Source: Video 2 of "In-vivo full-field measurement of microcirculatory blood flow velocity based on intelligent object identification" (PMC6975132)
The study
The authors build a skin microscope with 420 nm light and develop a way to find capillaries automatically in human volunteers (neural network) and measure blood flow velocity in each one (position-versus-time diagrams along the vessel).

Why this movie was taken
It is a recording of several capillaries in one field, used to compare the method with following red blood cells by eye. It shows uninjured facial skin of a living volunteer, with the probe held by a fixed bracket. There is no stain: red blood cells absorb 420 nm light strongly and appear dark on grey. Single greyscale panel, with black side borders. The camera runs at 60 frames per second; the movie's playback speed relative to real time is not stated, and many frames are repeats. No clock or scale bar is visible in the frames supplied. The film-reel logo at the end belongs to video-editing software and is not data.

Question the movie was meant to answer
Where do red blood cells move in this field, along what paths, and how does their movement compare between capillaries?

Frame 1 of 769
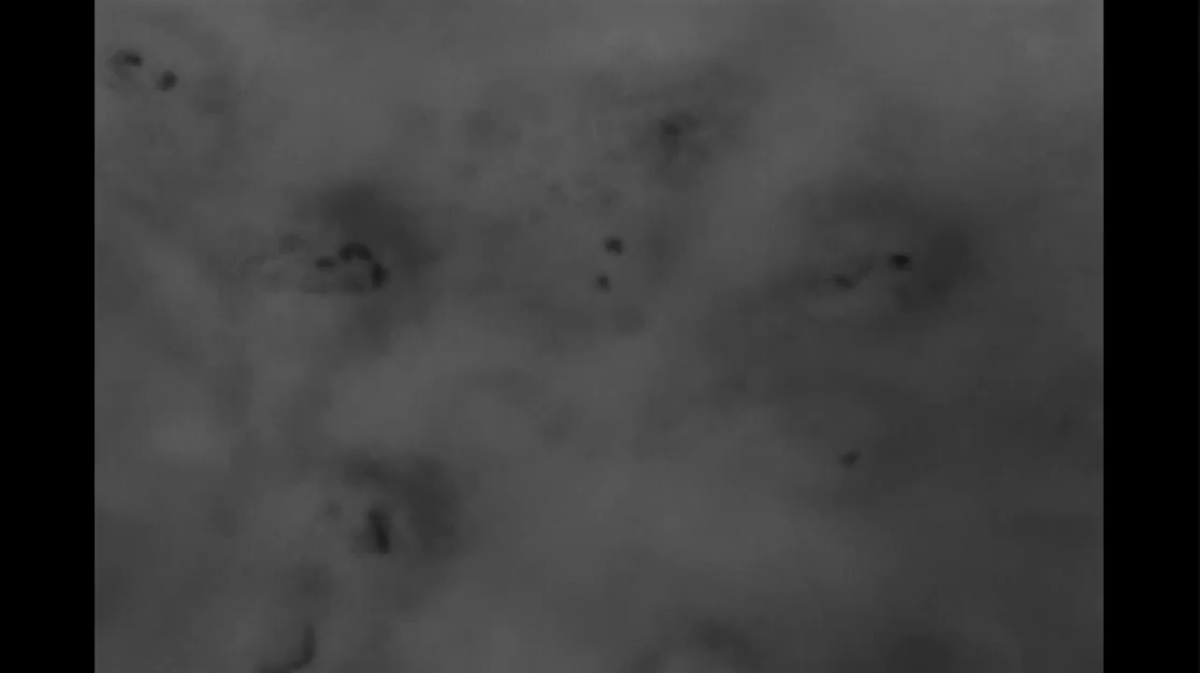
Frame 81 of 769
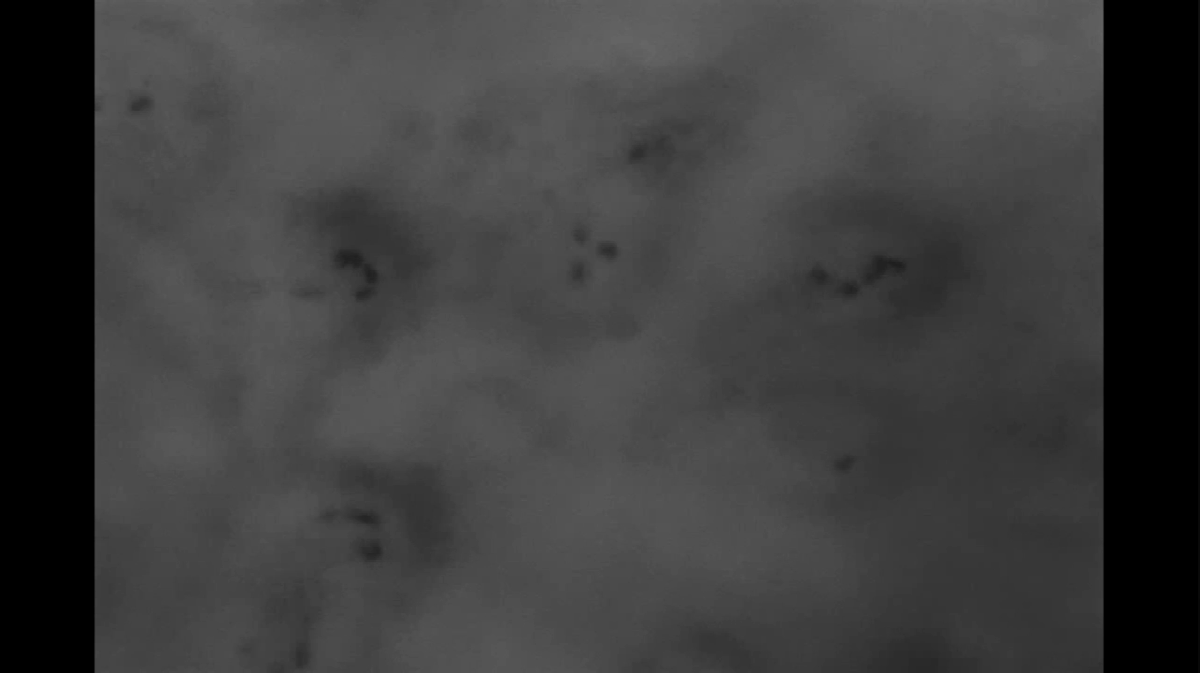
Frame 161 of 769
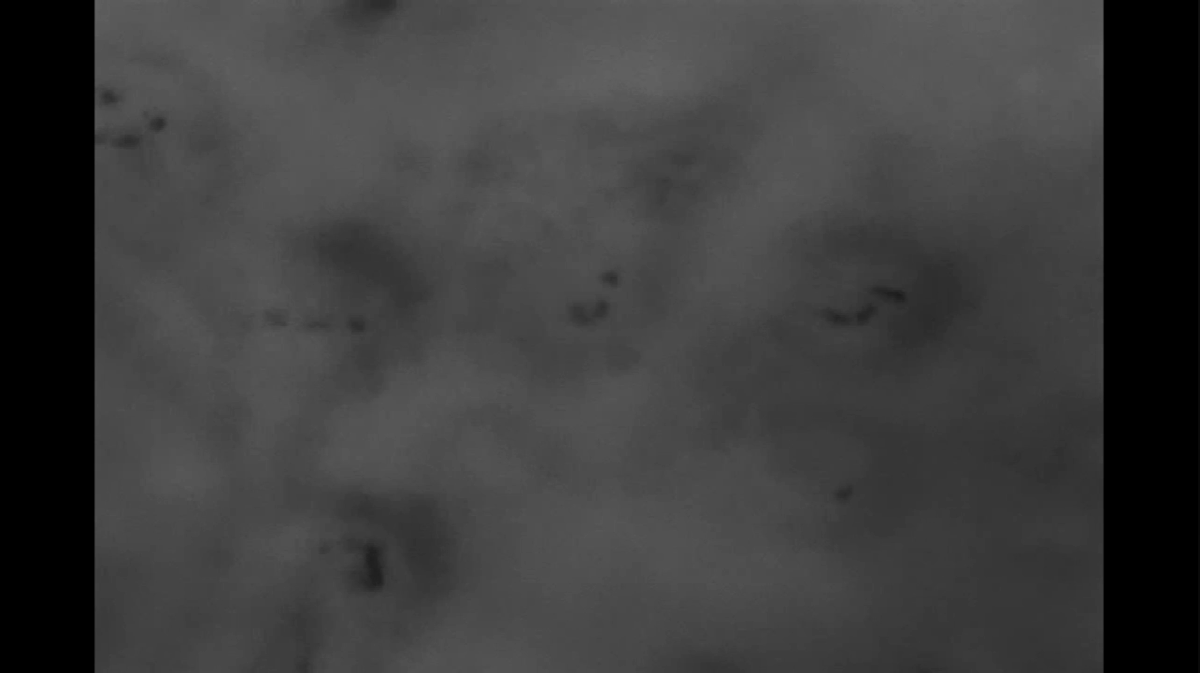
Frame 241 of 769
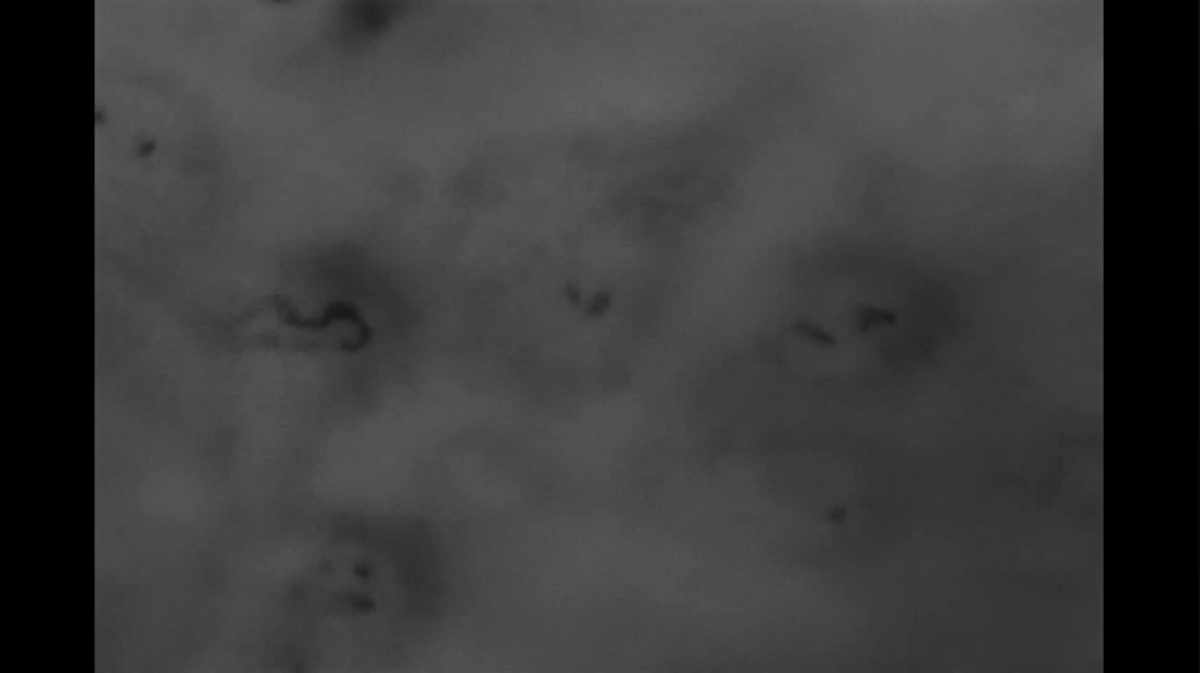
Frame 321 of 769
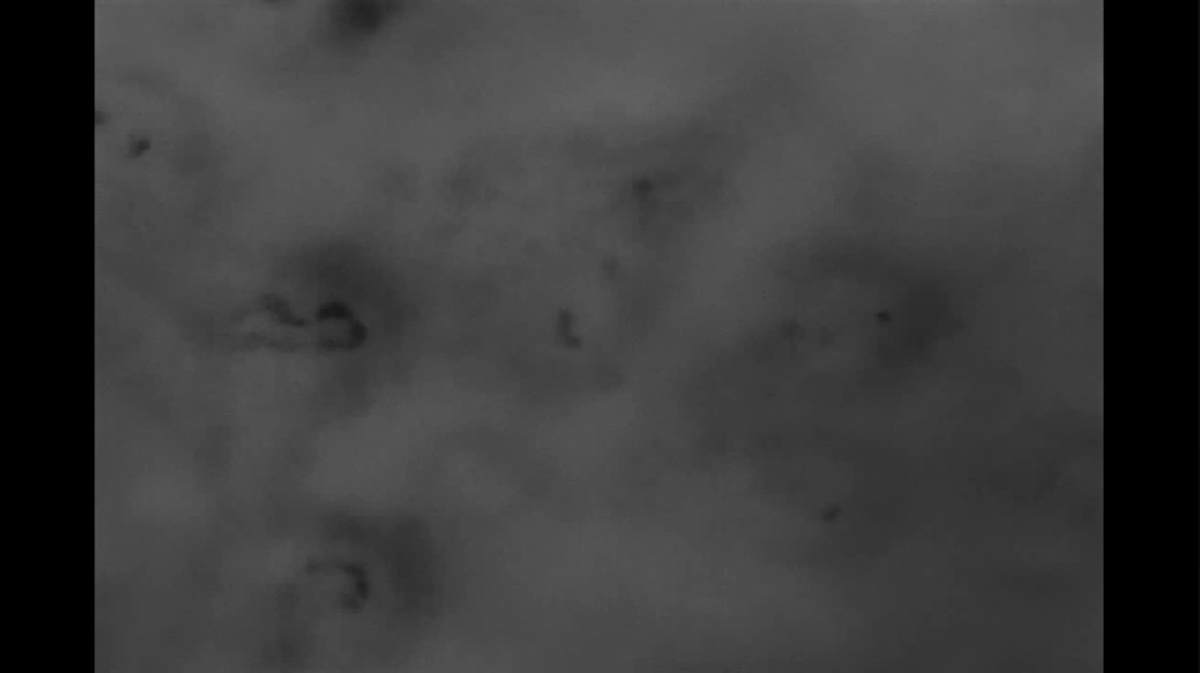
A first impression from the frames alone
One loop nearly stalls, clears to plasma and returns in a lastingly different flow state. Seen: red cells stay grouped round the crest at frames 91 to 145 while the upper limb is almost free of cells. The crest is empty at 161 to 164, and both limbs are densely filled by 182. The loop then stays well supplied to the end instead of going back to its early sparse state. Notes from intermediate frames add the near-stop and a pace about three times higher afterwards. Inference: the order (halted train, plasma-only stretch, dense column) is what a slow white cell upstream would leave once it passed, because white cells are transparent at 420 nm, deplete the cells ahead of them and pack those behind. The lasting change also fits a feeding vessel that relaxed or was released from pressure. No white cell is visible.

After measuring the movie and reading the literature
A skin capillary stalls, empties, then runs full
In one of five facial skin capillaries in view, red cells almost stopped while neighbours kept flowing, the loop then emptied completely, and blood came back denser and roughly three to four times faster for the rest of the film; the cause is not visible.

Skin capillaries are so narrow that red cells pass nearly in single file, so a hindrance at the entrance of a loop shows as a halted train with an empty stretch behind it. The first reader reported this in the hairpin loop at left. It happened once, in one of five loops, and its cause cannot be tested in this film.

The event itself is real. After removal of drift, a position-versus-time diagram shows the train parked at the crest from frame 81 to 141, its rear edge fixed within a few pixels while the cells ahead creep on. Three of four neighbours clearly keep moving in the same images; the fourth may slow a little. The inflow limb is empty in 28 consecutive images, and in no others at most thresholds. The train restarts between 141 and 145, speeds up, and the loop is wholly empty at 171. Two lone cells follow at 175 and the loop is full by 181-185.

The lasting change also holds. The dark share of the path was 0.47 in 24 early images and about 0.7 in the late ones; all 112 images from frame 185 exceed the early median, although 29 fall within the early range. Cells advanced about 20 pixels per image early and about 77 late, much like neighbour loop ii. The late speed rests on weak correlations. The loop was therefore slow from the start, and then caught up.

Why is open. A slow white cell is a known cause of clear gaps with packed cells behind, in human skin at this wavelength. Against it stand the lone cells leading the refill, the acceleration before the clear stretch had passed and a dense state that lasts to the end. No white cell is seen, and a search for a bright body found none, though such a search has little power here. The skin also slips: the largest sideways step in the film falls in the restart interval. But a second slip changed nothing and an earlier crawl ended without one, so only one of two large slips matches. Relaxation of an unseen arteriole would explain persistence best.

Video 1 shows clearings and slow phases without a lasting change. The paper, read in full, reports only averages from windows of 99 and about 220 ms. Gaps and single-capillary stalls are known; only the lasting switch is unusual, and one case does not establish it. The next test is to record slow loops at native rate with phase contrast, with and without small probe shifts.

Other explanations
1. Frozen or spliced frames: excluded; neighbours move during the stall and drift is continuous. <0.02.
2. Focus or drift hiding the cells: unlikely; halo and static texture remain at 171, and cells are followed out along the lower limb. 0.03.
3. Upstream branching sending plasma only: explains emptiness, and clearings recur in Video 1, but not by itself the near-stop. About 0.15 as main cause.
4. A general pressure or heartbeat effect: not the sole cause, since loops ii, iii and top-left do not stop; loop iv may slow slightly. 0.05.
White cell, mechanical release and arteriole cannot be separated in this film (see best_explanation).

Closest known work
Nearest, PMC5871877 (passages opened): 420 nm human nailfold video; moving clear gaps counted as white cells; cites red cells piling up upstream and depleted downstream, and warns of mere plasma pockets. Same: wavelength, human skin capillary, gap and dense follow-on. Differs: no velocity measured, no lasting change in the passages read.
PMC7763965 (passages opened): automated counting of such gaps; nothing on lasting change in the passages read.
PMC12340613 (passages opened): spontaneous brief stalls of single mouse brain capillaries, oxygen recovering on resumption. Same: one vessel stops and restarts. Differs: brain, return to the earlier level.
PMC13334891, PMC8962364, PMC8754422 (search openings only): capillary stalling in brain.
PMC4641192 (opened, no matching words).
Left as new: only the lasting switch of one skin loop from slow and sparse to neighbour-like flow, seen once.

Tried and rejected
Local registration per loop was biased by vessel content; global registration gave stable outlines in six epochs. Pair-by-pair shifts were unreliable late and replaced by averaged correlation with bootstrap. A first scale guess of 2.4 px/um was corrected to 1.24. Conversion to mm/s rejected. In my earlier version a dark fraction of 0.12 was wrongly given for the stall (it is a standard deviation; correct values 0.37 and 0.26), the stall has 19 images, not 18, and the slip account was rated too high.

